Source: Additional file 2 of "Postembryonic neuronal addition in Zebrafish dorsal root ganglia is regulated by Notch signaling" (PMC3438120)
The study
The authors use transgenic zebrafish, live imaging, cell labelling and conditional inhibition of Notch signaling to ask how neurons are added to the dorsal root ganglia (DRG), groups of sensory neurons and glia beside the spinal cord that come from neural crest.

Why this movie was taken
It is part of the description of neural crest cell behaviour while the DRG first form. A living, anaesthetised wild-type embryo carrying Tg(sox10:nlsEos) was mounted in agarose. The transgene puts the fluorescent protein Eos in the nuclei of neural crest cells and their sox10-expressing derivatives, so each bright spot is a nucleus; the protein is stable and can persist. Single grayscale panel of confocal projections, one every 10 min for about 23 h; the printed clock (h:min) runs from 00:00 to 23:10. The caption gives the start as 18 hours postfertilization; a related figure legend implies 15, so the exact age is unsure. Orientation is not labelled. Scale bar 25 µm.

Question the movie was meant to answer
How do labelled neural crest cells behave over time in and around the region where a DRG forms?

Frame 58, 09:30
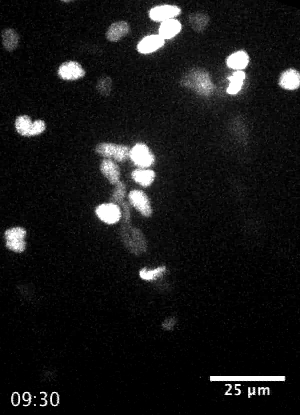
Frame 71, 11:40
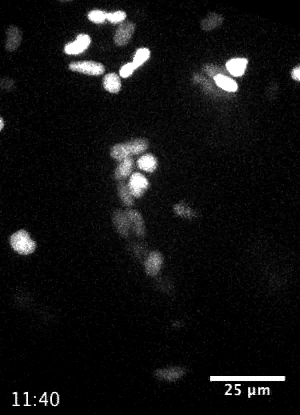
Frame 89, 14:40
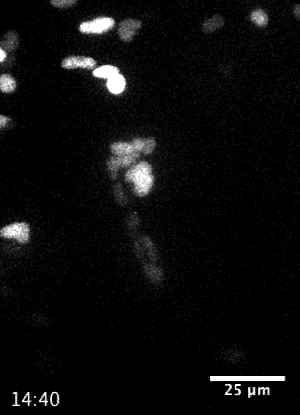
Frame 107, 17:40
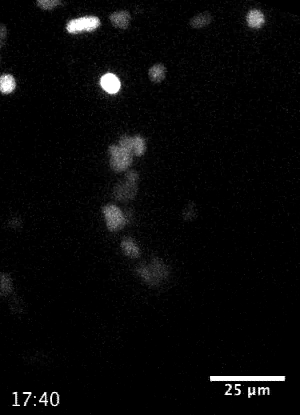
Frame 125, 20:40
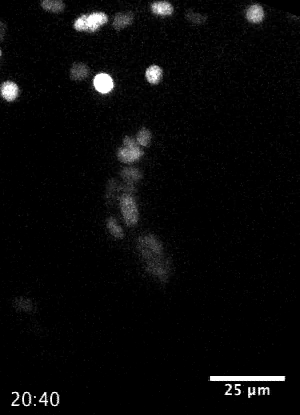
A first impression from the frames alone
Round nuclei switch on one after another in place at one dorsal level and never migrate. The notes treat the round bright dorsal cell as a crest cell that stopped. A very faint nucleus already lies at its place at 09:10 and brightens there (09:30, 10:30, 11:10). A saturated round nucleus occupies the same spot from 13:50 to the end, although another bright cell overlaps it between 11:50 and 13:10, so identity is not certain. The same pattern recurs at about the same level: one cell near the field edge is dim around 12:30 and bright by 15:10; one on the other side is faint at 16:30 and bright by 19:10; one is barely visible at 19:50 and saturated by 23:10. Fainter ones appear after 21:50. Each stays within a few micrometres while its signal ramps over about 2-4 h, so none is seen arriving. Some sox10 reporters are known to label spinal interneurons and oligodendrocyte-lineage cells, so these may be non-crest cells in the spinal cord starting reporter expression. Slow movement toward the imaged depth is the main alternative. If they are not crest, not every bright nucleus here belongs to the crest lineage, and the faint nucleus just dorsal to the cluster may not be a late recruit.

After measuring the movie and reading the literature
Spinal-cord cells probably switch on crest reporter
Seven round nuclei above a forming ganglion brighten one after another without being seen to arrive, probably because spinal-cord cells begin making a reporter usually used to mark neural crest, a property of such reporters that is already in print.

What cannot be tested comes first. This is a one-channel projection of one embryo, with no depth information, cord boundary or cell-type marker. Switching on in place is therefore an inference.

What is seen: 7 of 7 tracked round nuclei dorsal to the ganglion brighten near where they are first detected, at different times from frame 57 onward. Six move under 3 µm during the ramp and one, B, up to 5.6 µm. Three are still dim at the end. Four of the seven form a row; the others lie higher or lower.

The serious rival is entry through a face of the image stack. The stack appears to have been reset at frames 83, 107 and 118, and slightly at 130. At 118 nucleus B falls from 219 to 30 and returns in six frames, growing from 3.7 to 5.3 µm. That supplies a control. B's first ramp is slower and, at equal brightness, wider (4.7-4.8 against 4.0 µm); C is nearly full size while dim; E and F do not widen. These four favour turning on. A and D are ambiguous, since they also widen, and G looks more like re-entry. A gain rise is excluded because the ganglion dims meanwhile.

Additional file 3 makes a cord origin plausible. There about eight Eos nuclei brighten from background inside the TagRFP-labelled cord, in projection, while a crest cell is seen travelling, already bright. One of these nuclei brightens unusually fast, and some later shift, so 'never migrate' is too strong. I put 0.75 on most of the seven being spinal-cord cells starting the reporter. Neuron versus oligodendrocyte precursor is unresolved, and whether endogenous sox10 is expressed is unknown. The faint nucleus E need not be a late ganglion recruit, but this is not shown.

The source passages read do not mention these nuclei. Figure 2 is cropped to the ganglion and Figure 4 shows later ganglia only. The explanation is in print: sox10-promoter GFP labels the neural tube weakly at 24 hpf and well at 48 hpf, including interneurons and Rohon-Beard neurons, and a sox10:eos study describes a ventral cord cell initiating expression and separates non-crest cells by photoconversion. What remains is single-nucleus timing in one embryo. The practical point is a caution: in this line a bright nucleus alone does not prove crest origin.

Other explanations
1. Entry through a stack face, by drift or by movement in depth: about 0.17 as the main cause; about 0.5 for G alone. For: proven re-entry of B, A and B near a face, widening of A-D, G. Against: B at matched intensity is wider and slower than its own re-entry; C, E and F; staggered onset; repetition in Additional file 3.
2. Stationary crest or pigment precursors raising the reporter late: about 0.08. For: crest crosses this projected region early and no cord marker exists in this movie. Against: sites of B, E, F and G at background beforehand; similar nuclei within the cord outline in Additional file 3.
3. Gain or display change as sole cause: excluded, the DRG dims at the same time.
4. E as a late crest recruit to the DRG: about 0.2; it appears near frame 132 and does not join by frame 140. Nuclei above the DRG in Additional file 3 lie in the cord outline in projection only.

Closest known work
Nearest: PMC2601039 (Dutton 2008, opened). Same: sox10-promoter GFP in CNS interneurons, Rohon-Beard neurons and oligodendrocytes; germline neural tube + at 24 hpf, ++ at 48 hpf, - at 96 hpf. Differs: static scoring of GFP. Left as new: only the staggered brightening of single nuclei.
PMC4181976 (opened by keyword): Tg(sox10:eos); describes a cell that initiates sox10 expression in the ventral cord, and whole-animal photoconversion to separate non-crest cells. Differs: ventral, 48-72 hpf, cells exit the cord.
PMC5333849 (opened by keyword): sox10-expressing oligodendrocyte precursors in trunk cord at 48 hpf. PMC2518861 (opened by keyword): Sox10 enhancers active in oligodendroglia by 48 hpf.
Search result only, not opened: PMC7886336.

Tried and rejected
Repeated frames: none. Gain rise: rejected. Stack entry: tested in all seven; disfavoured in B, C, E, F, undecided in A and D, favoured in G. Tracking failed where bright nuclei cross (A before frame 57; C's site before 119), and those points were dropped. The bright elongated nucleus about 7 µm from C's site, lost at frame 118, differs in shape, but identity with C is not strictly excluded. In Additional file 3, sizes near the DRG were spoiled by neighbours and not used. RFP content of the cord nuclei was not measured, since axon overlap and converted Eos confound it. Two searches for dorsal sox10-reporter interneurons in this line found none.

